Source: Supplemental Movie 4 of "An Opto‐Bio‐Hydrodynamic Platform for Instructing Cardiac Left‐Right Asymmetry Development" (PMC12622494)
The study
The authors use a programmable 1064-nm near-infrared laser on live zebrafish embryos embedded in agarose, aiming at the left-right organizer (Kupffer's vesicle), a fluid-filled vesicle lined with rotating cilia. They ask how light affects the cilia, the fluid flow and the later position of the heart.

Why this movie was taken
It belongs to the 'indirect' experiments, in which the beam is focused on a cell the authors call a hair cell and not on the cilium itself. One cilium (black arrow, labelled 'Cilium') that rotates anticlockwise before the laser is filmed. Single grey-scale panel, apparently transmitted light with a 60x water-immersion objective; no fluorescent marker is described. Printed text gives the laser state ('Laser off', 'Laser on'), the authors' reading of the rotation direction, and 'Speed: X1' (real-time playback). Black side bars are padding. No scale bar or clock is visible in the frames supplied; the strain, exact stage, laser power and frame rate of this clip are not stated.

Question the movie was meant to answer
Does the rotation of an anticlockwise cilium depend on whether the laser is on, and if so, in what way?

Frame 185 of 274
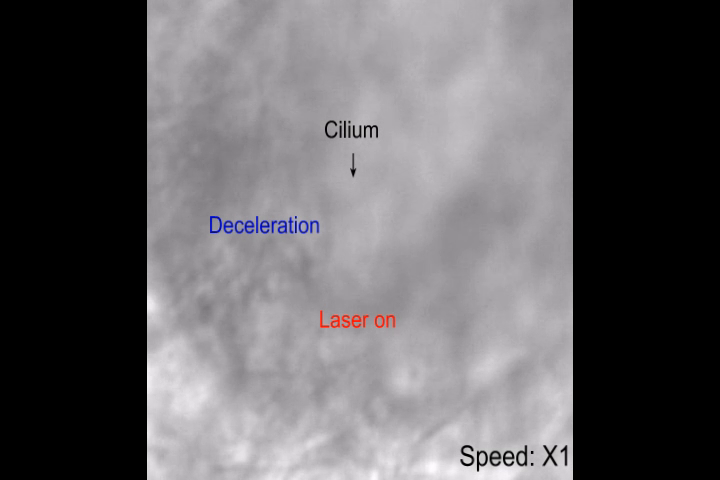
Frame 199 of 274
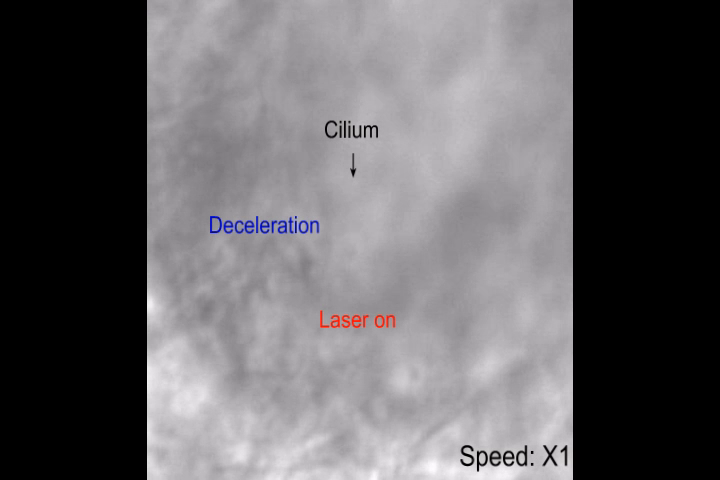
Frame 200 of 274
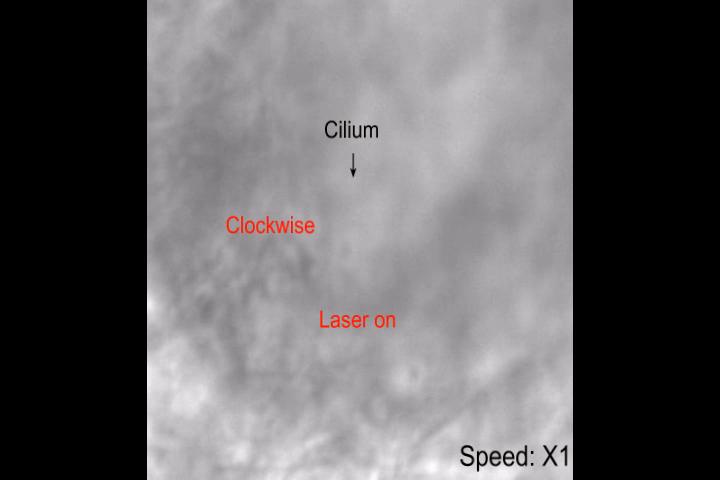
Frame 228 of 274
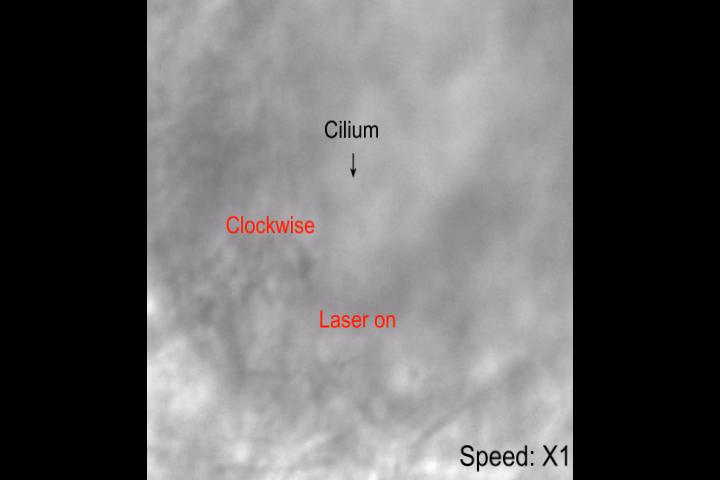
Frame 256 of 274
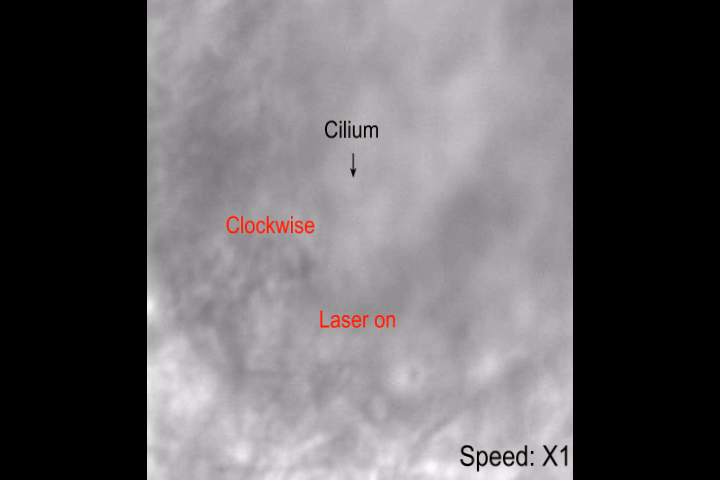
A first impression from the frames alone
The larger change comes late, after a steady plateau and with no announced change of stimulus. Seen: the cilium holds about 21 frames per anticlockwise turn for several turns, then around frame 200 changes to clockwise, first at about 20 and then about 10-12 frames per turn. In signed turns per frame, the late change (about 0.15) is several times the net change from baseline to plateau (about 0.03). Focal heating should level off within milliseconds over a cell-sized distance, so a single simple heating step does not predict this delay. Candidates are slow warming of surrounding tissue, a calcium event in the targeted cell, a threshold in axonemal state, or an unmarked change in power or beam position. The nearby cells look continuous across frames 199-200, which argues against a long cut there.

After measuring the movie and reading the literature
Cilium's late reversal may be a video illusion
In one movie a zebrafish cilium seems to reverse its spin seconds after a laser is said to go on, but a neighbour and the tissue change at the same frame, and a slow camera could make a modest speed-up look like a reversal.

The cause was not tested: that needs fast filming and a laser power log, neither available. What follows is one cilium in one movie.

The first reader's observation is right. The labelled cilium turns anticlockwise at 0.074 turns per frame before the laser caption, slows to about 0.04 for roughly 95 frames, then stops and turns clockwise around frame 200, reaching 0.095. The late change is more than four times the early one.

The reader discussed this mainly as a delayed response, with an unmarked power or beam change as one candidate. Of two other moving spots, one changes clearly, from 0.17 to 0.33 turns per frame at frame 199; the other is faint and its timing is not established. The tissue shows its largest step at frame 200 and none at 101, where 'Laser on' appears. In 2 of 2 companion clips measured, cilia respond in the first window after the laser or power caption. So the change was probably not confined to the target: true onset, more power, a beam or focus move, or a short cut.

The reversal itself is doubtful. Published Kupffer's vesicle cilia turn at about 30-34 times a second. Filmed near 25 frames per second (inferred from a two-second title card), they would appear to turn slowly, and the apparent direction would flip as the true rate passed the frame rate. Adding one hidden turn per frame makes the three changes 1.145, 1.139 and 1.142 times; at face value one reverses, one nearly doubles and one rises by 64%. The cilium's shape at each phase is similar in both directions.

Several measurements go against this. The lower spot's handedness leans anticlockwise in all five windows, so it fits only if it truly turns the other way. Two hidden turns fit nearly as well. Agreement is looser just after the switch. The slowing near frame 101 is not shared. The paper mentions a high-speed camera and plots speeds above the 25 fps limit. I put aliasing at about 65% and a real reversal under a power step, which matches Figures 3f and 3h, at about 23%.

The paper reports the reversal as progressive and plots it over minutes, without the plateau and step. Undersampling errors in beat frequency are known (PMC9178357). What is left as new is a caution about this clip. Filming such a cilium at 500 frames per second with a power log would settle it.

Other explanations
1. Real reversal of a slow cilium driven by a power step at 200. For: Figures 3f and 3h show deceleration at 75 mW and reversal above about 90 mW; the tissue step fits. Against: near-equal 14% ratios would be chance; shape per phase is little changed; rates are about ten times below published values. About 23%.
2. Delayed biological switch at constant laser (calcium event, axonemal threshold). For: caption says laser on from 101; target alone slows slightly then. Against: one neighbour and the tissue change at the same frame; S3 and S5 (2 of 2) respond in the first window. About 5%.
3. Slow warming to a threshold. Against: flat plateau of about 95 frames, then a step. It may explain the slow rise after 200. About 5%.
4. Splice or reversed clip. Background similarity decays monotonically, no mirrored or repeated frames, ordinary 199/200 correlation. A short cut at 200 is not excluded (about 15%) but would not alone produce a reversal.
5. Drift or focus. Shift at 199-200 is 0.1 px; a small focus change could be part of the tissue step.
Shares 1-3 compete with (b); 4 and 5 overlap with (a).

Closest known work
Nearest opened: PMC9178357: cilia filmed above 600 fps and down-sampled to 30 fps give wrong beat frequencies; at least 150 fps advised. Same undersampling problem; differs in mouse airway/ependyma and, in the passages read, not apparent direction. PMC12622494 (source, opened): same reversal, read as real. PMC5383854 (opened): wild-type Kupffer's vesicle cilia 33.9 +/- 3.48 Hz at 500 fps and 26 C; 42.1 Hz quoted from others; no laser. PMC9816872 (opened): review, about 30 Hz. PMC6008050 (opened): Kupffer's vesicle cilia at 1000 fps. PMC3555903 (opened): abstract on high-speed video of these cilia. PMC7614964 (search result only): direct force on a cilium, not reversal. Left as new: only the measurement that in this clip a neighbour and tissue change with the target, and that aliasing would account for the reversal.

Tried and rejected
Two-component principal-component phase: too crude, replaced by template tracking. Mirrored, duplicated or spliced frames: none found apart from a possible short cut at 200. Drift: about 0.1 px. Mean brightness as laser marker: no clear step at 101 or 200. Motion blur: not decisive, since S5 shows a short shutter is possible. Neighbour and S3 handedness: too weak to decide; bottom's leans against my assumed sign. Top spot changepoint: unreliable. Searches for laser- or temperature-driven reversal of nodal cilia: nothing matching. Not done: beat regularity as a test of aliasing, a chance estimate for the ratio match, S1, S2 and S6 measurements.

